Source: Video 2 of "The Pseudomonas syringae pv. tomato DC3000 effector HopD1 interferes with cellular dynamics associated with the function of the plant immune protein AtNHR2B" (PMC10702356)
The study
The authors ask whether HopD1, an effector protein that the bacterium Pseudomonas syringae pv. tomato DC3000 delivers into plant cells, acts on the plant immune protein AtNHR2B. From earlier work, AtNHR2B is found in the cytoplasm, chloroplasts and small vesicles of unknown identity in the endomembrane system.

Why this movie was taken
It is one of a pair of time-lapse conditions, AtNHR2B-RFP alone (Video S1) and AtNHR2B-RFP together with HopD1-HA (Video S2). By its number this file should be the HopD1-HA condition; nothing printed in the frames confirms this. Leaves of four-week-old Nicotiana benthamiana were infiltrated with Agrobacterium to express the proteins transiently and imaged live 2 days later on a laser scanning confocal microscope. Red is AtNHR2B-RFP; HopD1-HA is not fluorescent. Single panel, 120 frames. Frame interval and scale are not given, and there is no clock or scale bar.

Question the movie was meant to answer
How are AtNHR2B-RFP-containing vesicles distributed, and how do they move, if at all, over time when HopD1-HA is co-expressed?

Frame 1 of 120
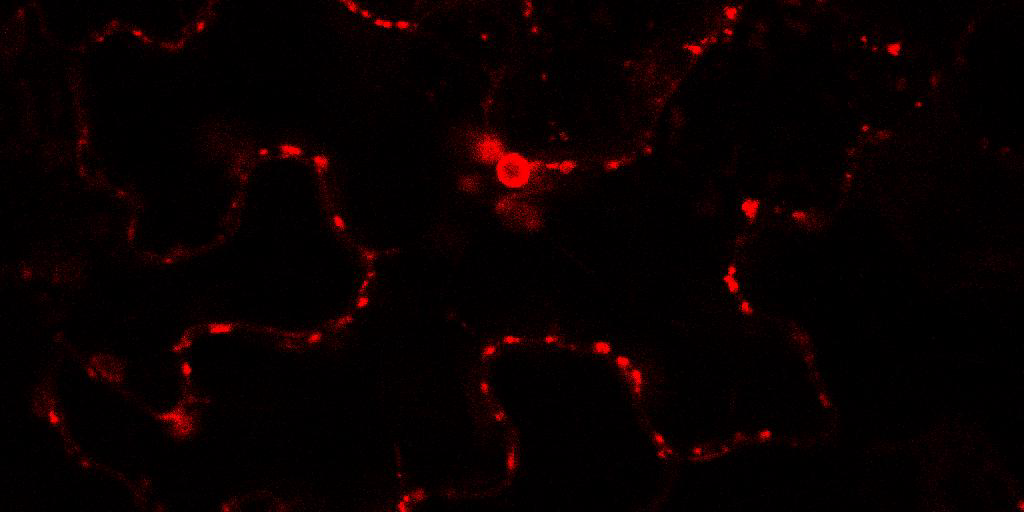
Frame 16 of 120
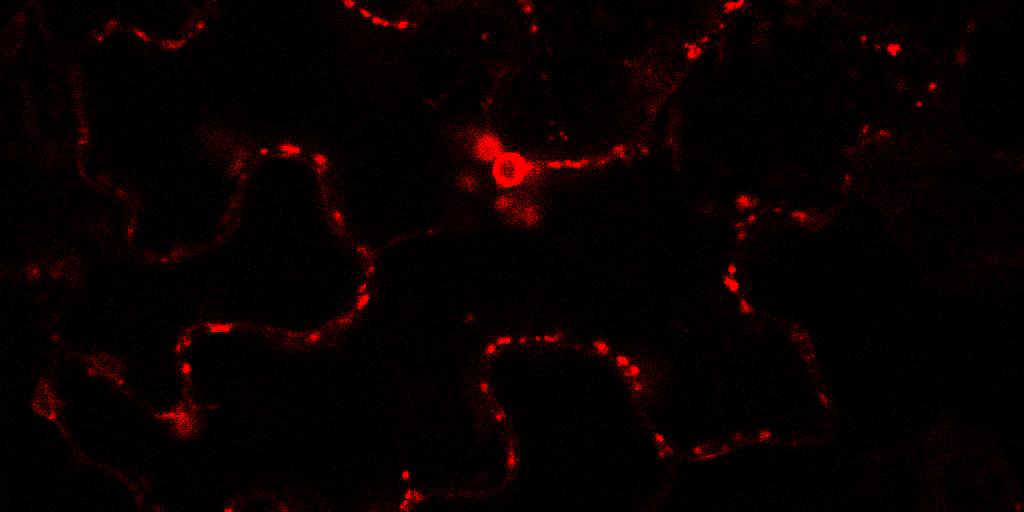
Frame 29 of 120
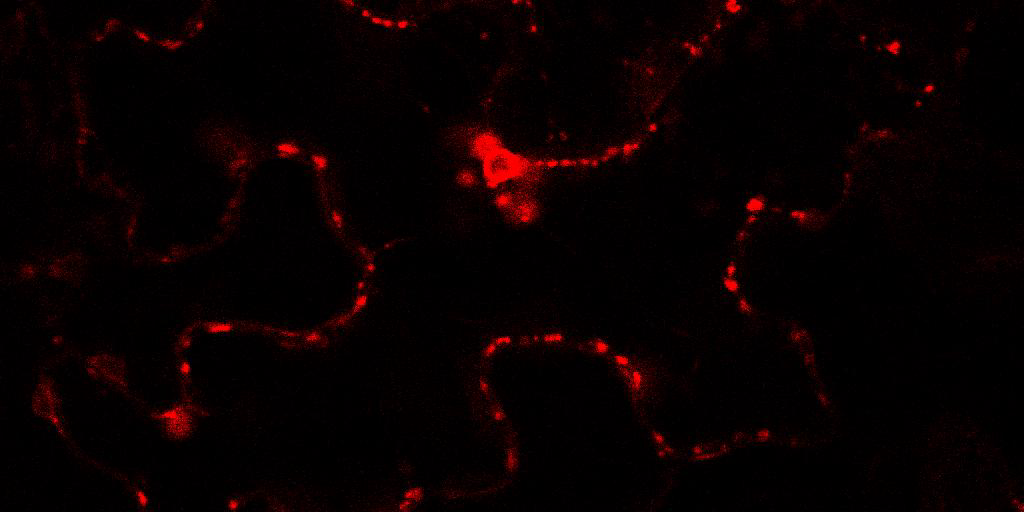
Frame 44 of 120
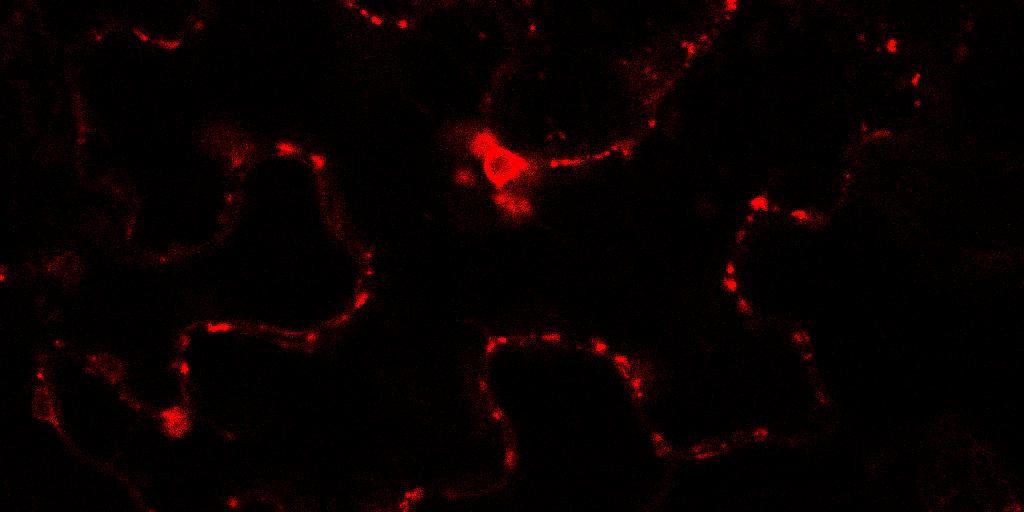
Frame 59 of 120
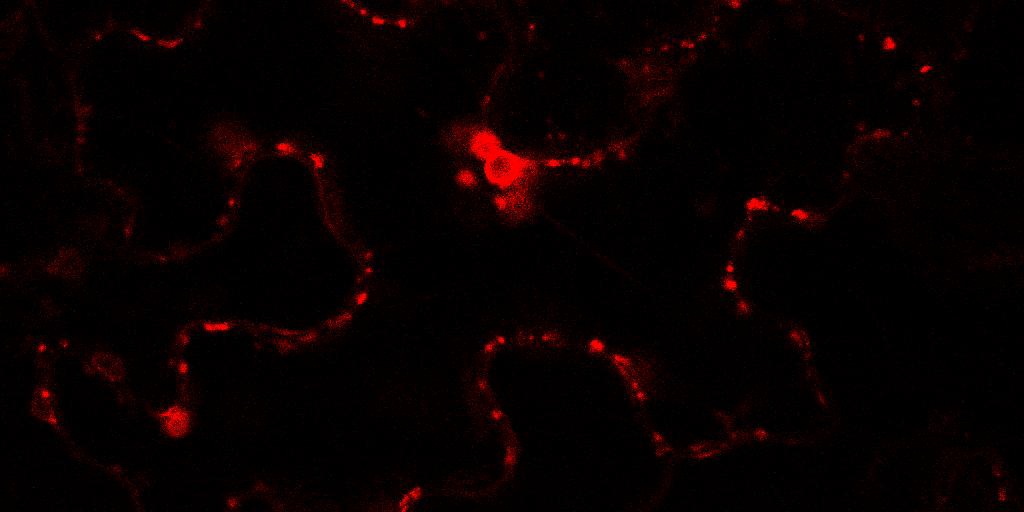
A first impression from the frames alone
Separate diffuse patches each condense into compact round bodies, one of them into a rim with a dim core. Seen: the neighbour of the ringed body is a diffuse patch at frame 1, a more defined disc by about frame 52, and a rim with a dim core by about frame 86, kept to frame 120. The small body beside it changes from a faint blur to a compact bright spot by about frame 79. The distant lower left patch changes from a star-like blur to a round body by about frame 40. The original ringed body has a sharp rim at both the start and the end. Inference: slow axial drift bringing plastids into focus is the simplest reading, and a stable rim on one body does not exclude it because bodies lie at different depths. The creative alternative is progressive recruitment of AtNHR2B to plastid or enlarged endomembrane surfaces, in which a compartment passes from diffuse to solid to rimmed. If real, this would be a slow relocation from vesicles and cytoplasm to large compartments, which the background does not describe.

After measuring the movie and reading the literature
Blurry plant-cell bodies sharpen because focus drifts
In one movie of a fluorescent plant immune protein, five of twelve round bodies brighten while three fade, which is best explained by the imaging plane slipping slowly through the leaf rather than by the protein moving onto those bodies.

First, the limits. The test that would settle the cause, a z-stack over time with chlorophyll and envelope markers, does not exist for this movie, and there is one published field per condition. The cause below is inferred.

What is seen. In a leaf epidermis making AtNHR2B-RFP, all three named bodies go from diffuse to sharply bounded over 120 frames. The neighbour of the ringed body gains a dim core from about frame 61. The small body becomes bright but stays solid. The lower left body is a faint disc under a bright strand at first, then a clean disc without a dim core. 'Condense' is not right: the half-maximum radius ends larger in 4 of 4 bodies measured.

Counting all round bodies I could pick by eye changes the picture. Of 12, 5 gain signal, 3 lose it and 4 show no consistent trend; 2 of 12 pass from no core to a dim core. Change in both directions is what a moving focal plane gives. Puncta contrast falls in 6 of 6 regions, but to 0.35 at upper right against 0.85-0.89 along two other walls, so bleaching alone does not fit. The field also drifts sideways smoothly. One unsaturated body widens with no later rise in its peak. With the supplementary scale bar, 1-2 um of axial travel would suffice if the bodies are spheres.

What does not fit neatly. The wall-width gauge was inconclusive. Two of the five gaining bodies show no rise in edge once divided by brightness, and one of the three losing bodies disappears within about 30 frames, too fast for slow drift. The central cluster deforms on its own. Local organelle movement therefore contributes. Recruitment of AtNHR2B to large compartments is not strictly excluded. In Video 1, 0 of 4 bodies sharpen, which cannot separate HopD1 from focus. Chloroplast identity rests on size and on earlier reports of AtNHR2B there; it is untested here.

Source paper. All figures were opened; the text I read does not describe this change. Supplementary Figure 1, second row, is this same field at about frames 73-78 (half-set test). Its caption says HopD1-GFP, whereas the movie is cited as HopD1-HA. I cannot say which label is wrong.

Closest opened paper is the source itself; PMC5815851 shows epidermal chloroplast movement with z-stacks. Nothing biological is left as new. Drift could also affect vesicle counts and tracks; that was not tested. Scored as an imaging artefact.

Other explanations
1. Individual organelles moving or rotating into or out of the plane, with no field-wide focus change: about 9% as sole cause; likely contributes in the central cluster and for (445,245). For: ringed body shifts and deforms, 4 of 12 no trend. Against: parallel slow change far apart plus regional loss of puncta. Untested without z.
2. Progressive recruitment of AtNHR2B to plastid or endomembrane surfaces: about 4%. For: 5 of 12 bodies gain signal while puncta contrast falls in 6 of 6 regions. Against: 3 of 12 bodies lose signal, puncta loss is regional, the ringed body is already rimmed at f1, and (70,265) widens without late peak gain. Single-plane data cannot strictly exclude it.
3. Swelling or condensation: about 1%. Radius growth in 4 of 4 rules against shrinkage; swelling is not separately testable.
4. Bleaching, clipping or compression as the cause: about 1%. Bleaching has the wrong sign for the 5 gaining bodies; clipping distorts absolute values of the neighbour and small body, but (70,265) is unsaturated.

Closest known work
Nearest opened: PMC10702356 (source), same field and protein; it counts and tracks vesicles and does not describe these bodies changing in the parts read.
PMC7064621 (opened, passages): restates AtNHR2A/B-GFP in cytoplasm, chloroplasts and unknown compartments; no time course.
PMC8967837 (opened, passages): AtNHR2B-GFP localisation changes 24 h after bacterial inoculation, with punctate bodies; between-treatment comparison, not live change.
PMC5815851 (opened, passages): N. benthamiana epidermal chloroplasts move and cluster at nuclei in immunity, imaged with time-lapse z-stacks; same cell type, different marker.
PMC10632781, PMC5943362, PMC11355451: search openings only (perinuclear chloroplast clustering; focus and stage drift).
Left as new: nothing biological. In my 8 searches' results nothing described AtNHR2B moving onto chloroplast rims, and this movie does not show it. The label mismatch is a note about the record, not a discovery.

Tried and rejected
Wall-ribbon width as focus gauge: 11, 12, 11, 13, 12, 12, 8, 7, 7 px; inconclusive, not used.
'At least five bodies sharpen alike' was my earlier wording; narrowed after counting all 12: 5 gain signal, 2 gain a dim core, and 2 of the 5 show no rise in edge divided by brightness.
'Condense' rejected: radius ends larger in 4 of 4, although the small body dips at f46.
Bleaching, repeated frames and saturation checked, rejected as causes.
Absence of HopD1-GFP inside the bodies is by eye from a contrast-adjusted printed panel, so I do not use it as a test.
The 12 bodies were picked by eye, not by a blind detector; fixed circles can include passing puncta. Spot match coordinates were read after seeing the movie, so not blind; the half-set test supports it.

